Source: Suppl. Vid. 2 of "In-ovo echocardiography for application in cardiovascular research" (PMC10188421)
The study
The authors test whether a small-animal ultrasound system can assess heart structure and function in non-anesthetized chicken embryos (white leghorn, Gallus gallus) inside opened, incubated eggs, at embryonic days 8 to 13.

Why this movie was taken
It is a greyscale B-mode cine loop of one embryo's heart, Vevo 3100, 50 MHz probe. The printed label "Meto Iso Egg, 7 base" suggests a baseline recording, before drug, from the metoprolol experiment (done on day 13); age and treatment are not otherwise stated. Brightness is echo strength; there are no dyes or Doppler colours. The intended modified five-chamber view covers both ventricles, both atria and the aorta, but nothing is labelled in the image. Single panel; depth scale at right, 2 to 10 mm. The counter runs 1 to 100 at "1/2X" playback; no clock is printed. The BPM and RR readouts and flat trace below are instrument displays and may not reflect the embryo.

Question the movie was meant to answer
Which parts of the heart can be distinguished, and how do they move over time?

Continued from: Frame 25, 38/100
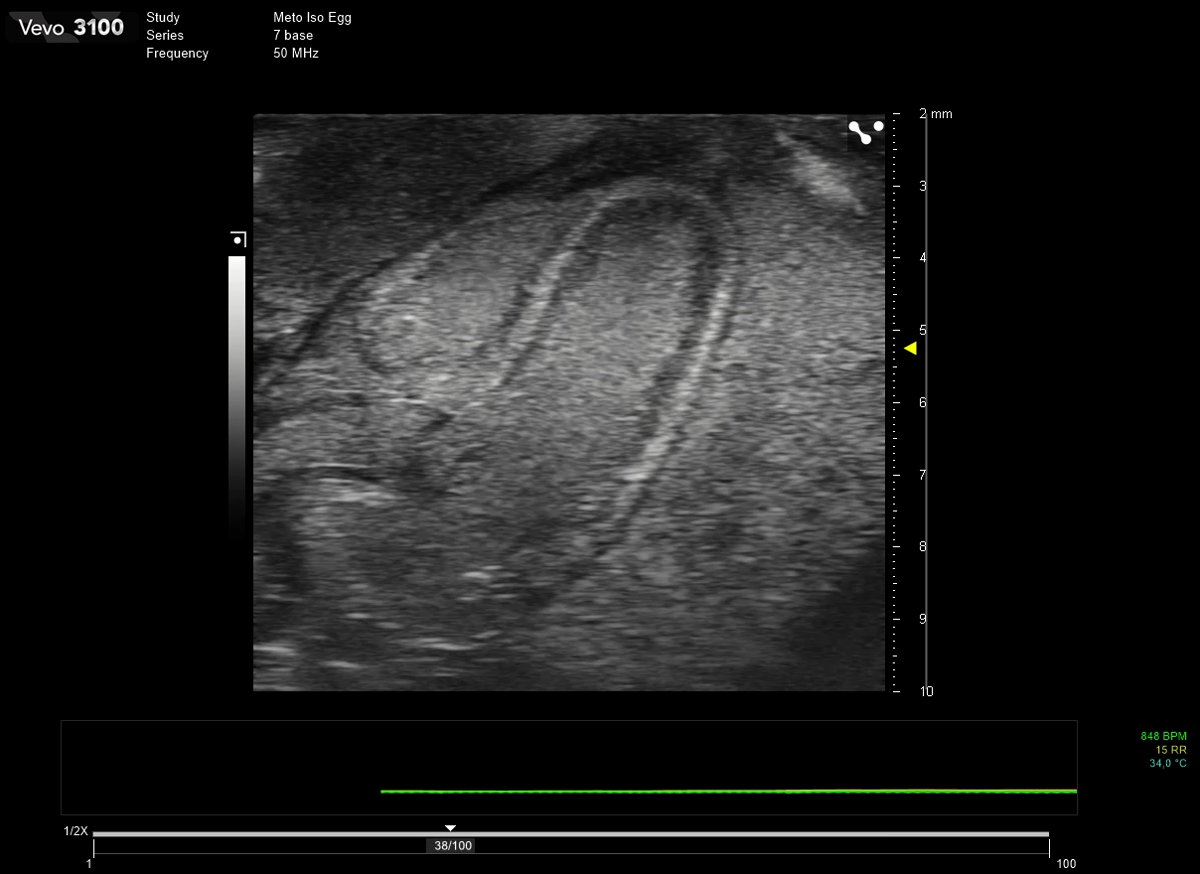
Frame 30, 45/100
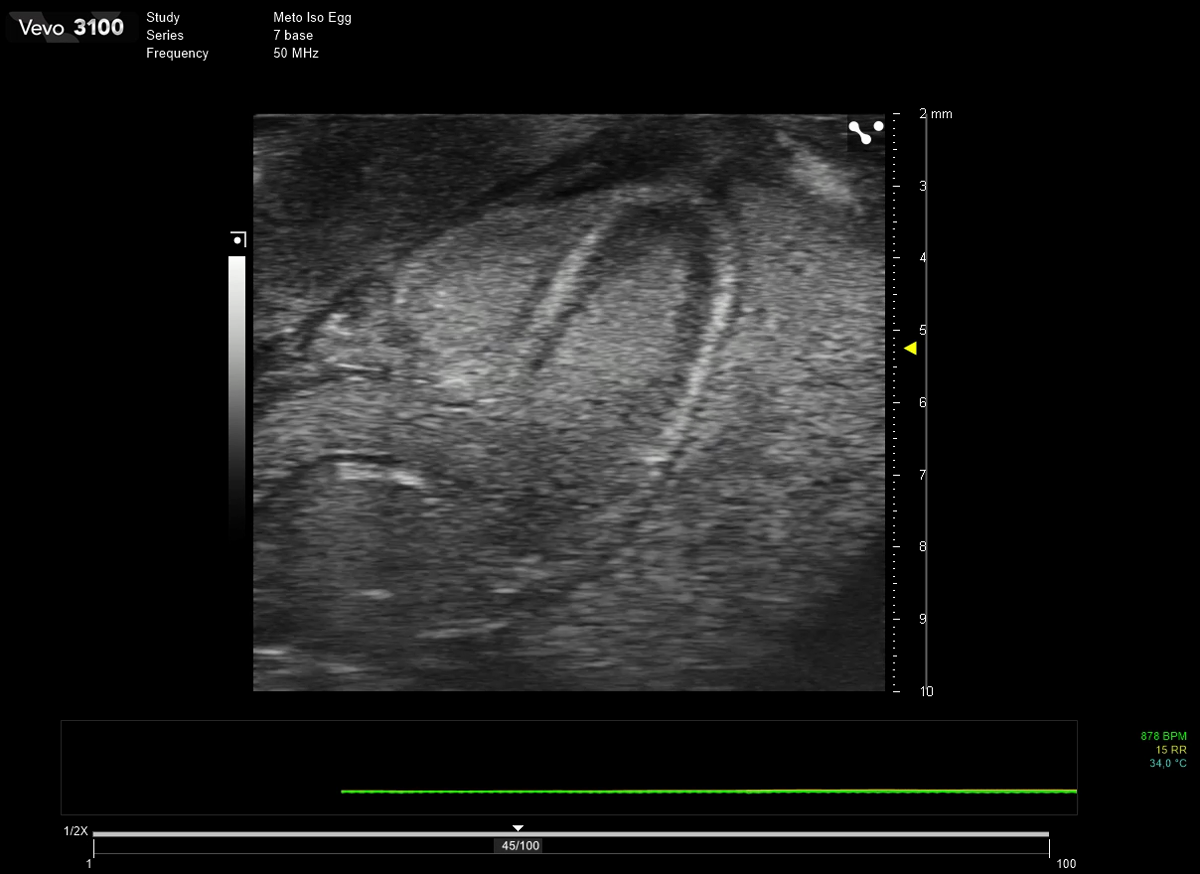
The ventricles complete filling, pause briefly, then begin a third contraction. From 38 to about 42/100 the probable left ventricle stays full with a thin apical rim, while its free-wall layer reaches furthest toward the base, marking end-diastole. A new Ca²⁺ transient then presumably re-engages crossbridges. By 44–45/100 this layer and the septal core are shorter, dark muscle thickens at the apex and free wall, and bright basal tissue rises from about 7.3 to 7.0 mm. The probable right ventricle's outer wall also draws toward the septum. At 45/100 the lumen is still fairly wide, so ejection is probably early, about 23 counts after the same phase last beat.

Short dark bands at the septal end of the basal channel persist to about 42/100, then disappear as speckle becomes continuous from ventricle to channel. Over the same counts the channel widens from about 0.9 to 1.2 mm. Together these fit an aortic valve opening and blood distending the root, though tissue leaving the image plane could look similar and no leaflet is followed.

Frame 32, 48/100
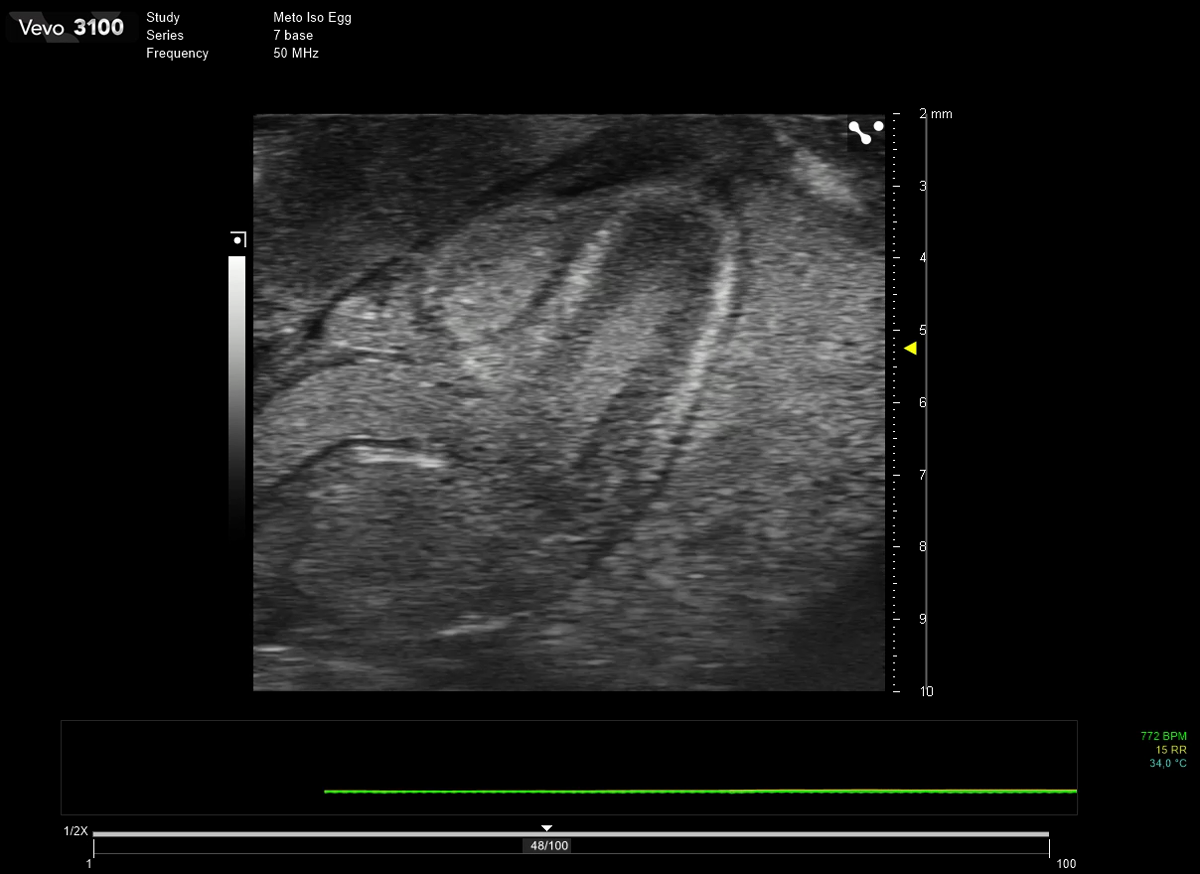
The third contraction moves into strong ejection, with both ventricles shrinking together. In the probable left ventricle, narrowing is modest to 46/100, then faster: by 48/100, dark muscle has thickened along the septum, free wall and apical cap, leaving an oblique strip of speckled blood pointing toward the base. Crossbridge cycling is presumably still shortening the fibres, as the mid-wall layer broadens and the basal wall rises about 0.2 mm while the apex stays fixed. The probable right ventricle's outer wall draws inward around a smaller blood pocket. The heart's state lies between those at 24 and 26/100, about 23 counts earlier, so the rhythm remains regular.

The basal channel shifts toward the apex with clearer borders and stays near its widest, about 1.2 mm, fitting an aortic root receiving blood. Behind its dark-and-bright wall lies a dim, rounded speckled area bounded by an echo near 9.2 mm. Its depth grows from about 2.15 to 2.4 mm as the base moves toward the apex. It could be the left atrium refilling against a closed atrioventricular valve, but its outline is faint and no leaflet is resolved.

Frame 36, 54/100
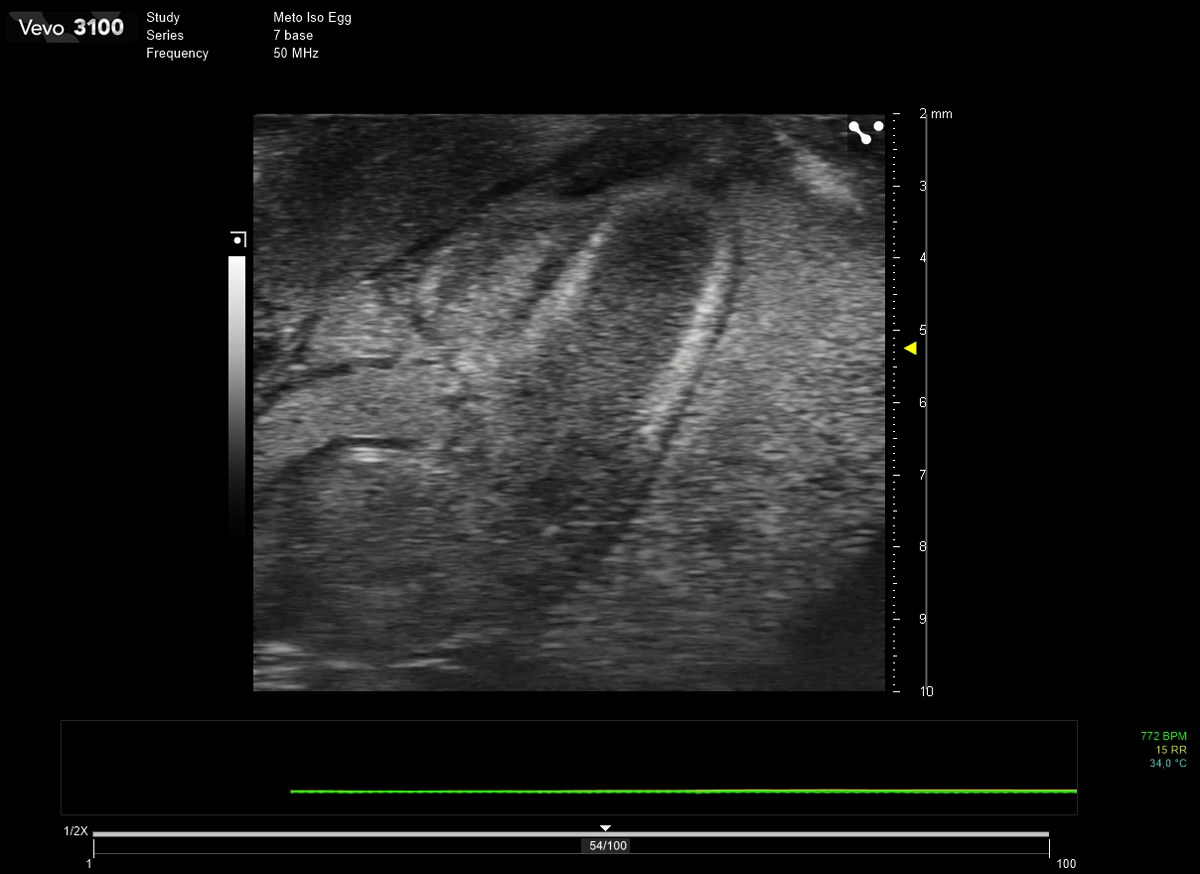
The ventricles complete ejection and pass through end-systole. The probable left ventricle loses nearly all its speckled blood by about 51/100, and dark, thickened muscle stays closed from septum to free wall through 54/100. Crossbridges probably hold this shape until Ca²⁺ removal drops the pressure enough for inflow. The mid-wall layer broadens and shortens to 51–52/100, then looks slightly slimmer. The base, closest to the apex at 51–52/100, has started back by less than 0.1 mm at 54/100, perhaps the first sign of relaxation, but no lumen has clearly reopened.

The probable right ventricle still holds a blood pocket at 51/100, when its outer wall is drawn furthest inward, and that wall has begun to move out by 54/100. The right side therefore seems to turn at about the same time as the left while keeping residual blood in this section.

Behind the basal wall, the dim rounded area reaches its greatest depth, about 2.5 mm, at 51–52/100. Nearly all of the gain comes from its near wall moving toward the apex; the far echo stays near 9.2 mm. This fits a left atrium collecting venous blood while its valve is shut. The basal channel narrows from about 1.2 to 1.05 mm, as a recoiling artery would.

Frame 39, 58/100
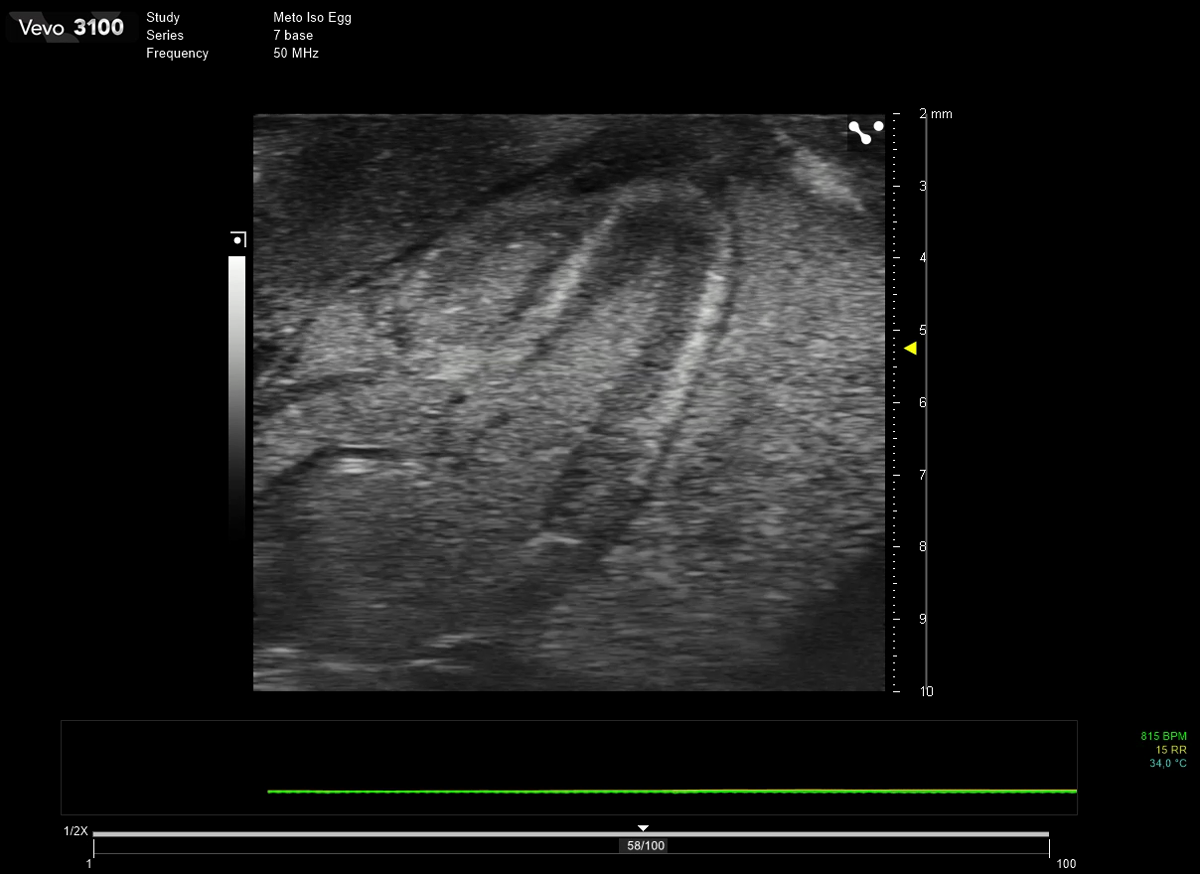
The ventricles relax and begin their third visible refilling. The probable left ventricle stays nearly closed at 55/100, but by 57/100 speckled blood parts the septum from the free wall, and by 58/100 it reaches the still-thick apical muscle cap. Ca²⁺ removal has presumably released enough crossbridges for pressure to fall below atrial pressure. The muscle slims, and the reopening comes about 23 counts after the last one, so the rhythm holds. The probable right ventricle remains too blurred to time.

The bright basal wall moves from about 6.8 to 6.95 mm, while the echo beyond the dim rounded area stays near 9.2 mm. The area therefore becomes slightly shallower as the ventricle fills, supporting a left atrium emptying through an open valve. The short echo near 8 mm returns at the end of a dark oblique band, fitting a leaflet or annulus.

Short dark bands mark the place where the basal channel meets the ventricle, and the channel stays at its narrow width, just under 1 mm. Both fit a closed aortic valve and a recoiled artery, though no leaflet is followed.

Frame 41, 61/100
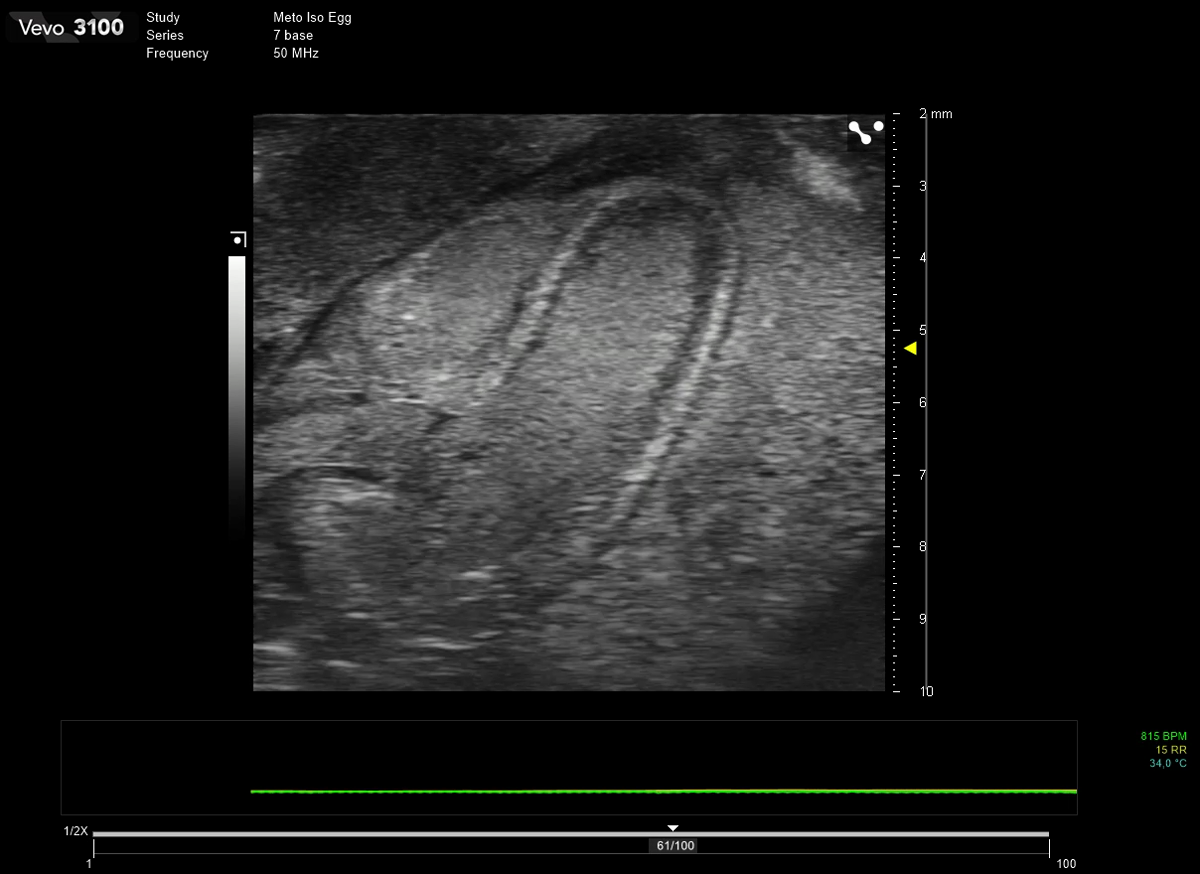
The left atrium is probably contracting, giving both ventricles a late push of blood. The probable left ventricle widens by 60/100 but keeps an apical cap; by 61/100 speckled blood reaches a thin rim. The probable right ventricle rounds out with it, while the septum and free-wall layer lengthen toward the base as their relaxed fibres stretch.

The basal wall moves from about 6.95 to 7.3 mm, fastest between 60 and 61/100, and the dim basal area loses about 0.2 mm of depth. A dark, curved edge bounds this area on the side away from the ventricle, clearest at 60–61/100. It is probably atrial wall, thicker-looking as its chamber empties, although no wall is seen shortening and tissue entering the image plane remains possible.

The short echo near 7.9 mm shifts basally to about 8.4 mm, if it is the same structure, fitting an annulus or leaflet moving with the atrioventricular plane. Dark bands still mark the septal end of the basal channel, consistent with a closed aortic valve, though no leaflet is resolved.

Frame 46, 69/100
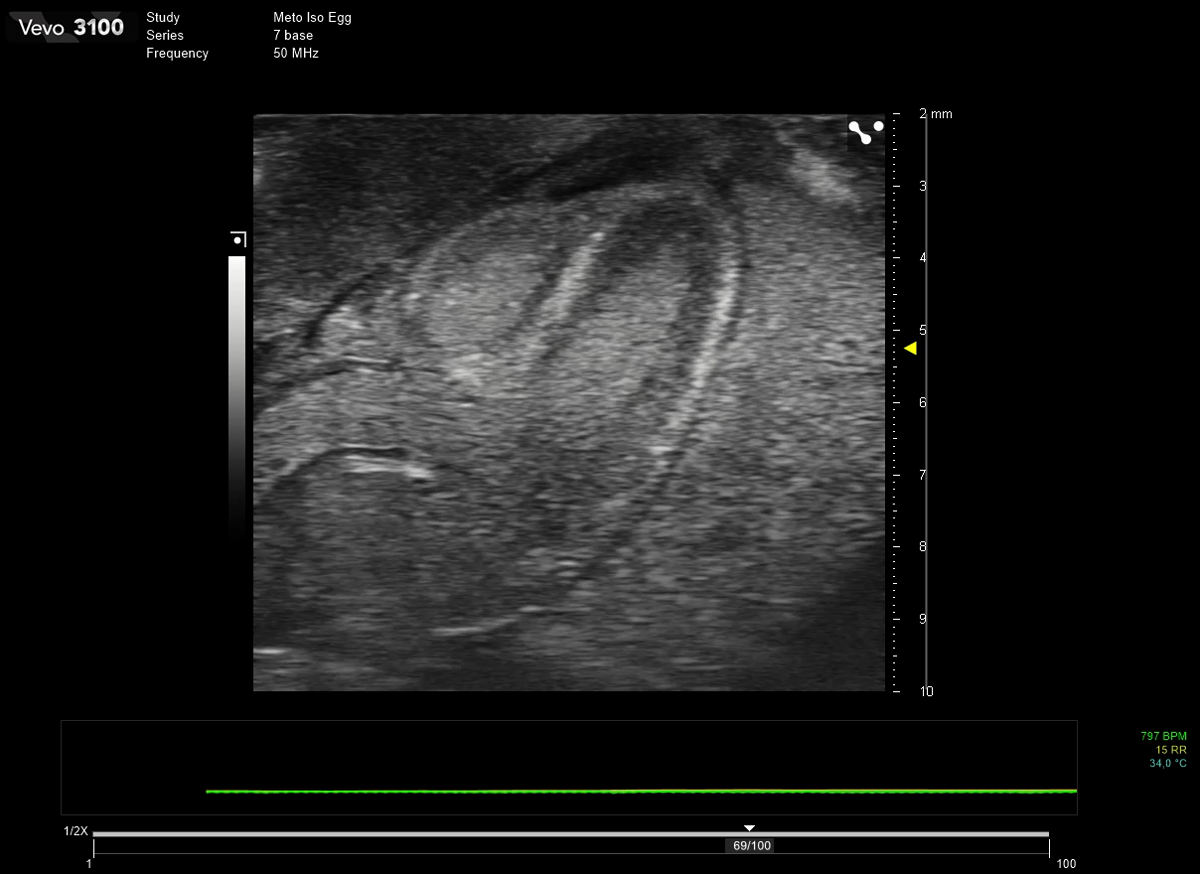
The ventricles finish filling and enter a fourth contraction. The probable left ventricle stays wide through 63–64/100. By 66–67/100 its mid-wall layer is retreating from the base, and by 69/100 dark muscle thickens along septum, free wall and apex, narrowing the speckled blood as crossbridges presumably re-engage. The probable right ventricle's outer wall draws inward and looks thicker, while the fluid space over the heart widens. This onset repeats about 23 counts after the last.

Dark bands at the septal end of the basal channel fade by about 66/100. The channel then widens from about 1.0 to 1.2 mm and its speckle joins the ventricle's, again fitting an opened aortic valve and a root distended by ejected blood, though no leaflet is resolved.

The basal wall rises from about 7.3 to 6.9 mm. Beneath it, a curved border now runs from the free wall's base to an echo near 9.1 mm. This is probably left atrial wall: the chamber's depth grows from about 1.9 to 2.2 mm as the atrioventricular plane moves toward the apex, making room for venous return.

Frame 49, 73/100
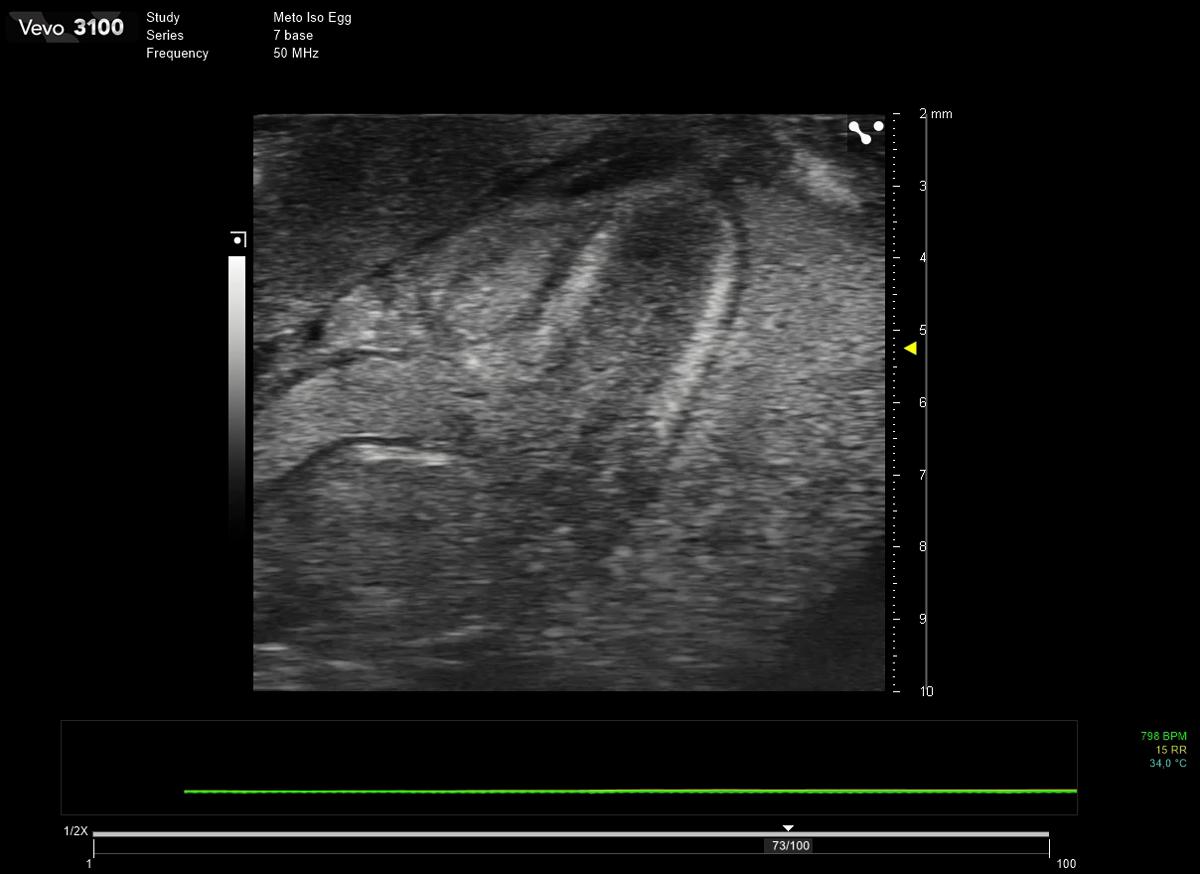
The ventricles go through strong ejection and approach end-systole. Speckled blood still forms a strip in the probable left ventricle at 71/100. By 73/100 dark, thickened muscle has replaced most of it, leaving only faint speckle between septum and free wall. Crossbridges presumably keep cycling while Ca²⁺ stays high: the mid-wall layer and septal core broaden, and that layer's basal end retreats toward the apex as the fibres shorten. The same phase came about 23 counts earlier in the last beat.

The probable right ventricle's outer wall draws inward, yet a distinct blood pocket remains, now bordered by a dark band on its basal side. This repeats the 51/100 picture, so some blood probably stays in this part of the right ventricle at each end-systole, although a consistently off-centre section could give the same impression.

The bright basal wall rises from about 6.9 to 6.75 mm, nearly all of it by 71/100, so longitudinal shortening is ending. The basal channel narrows from about 1.2 to 1.1 mm while ejection continues, as an artery does once runoff exceeds inflow. The probable left atrial echo near 9.2 mm fades but remains, and the chamber's depth has grown to about 2.4 mm.

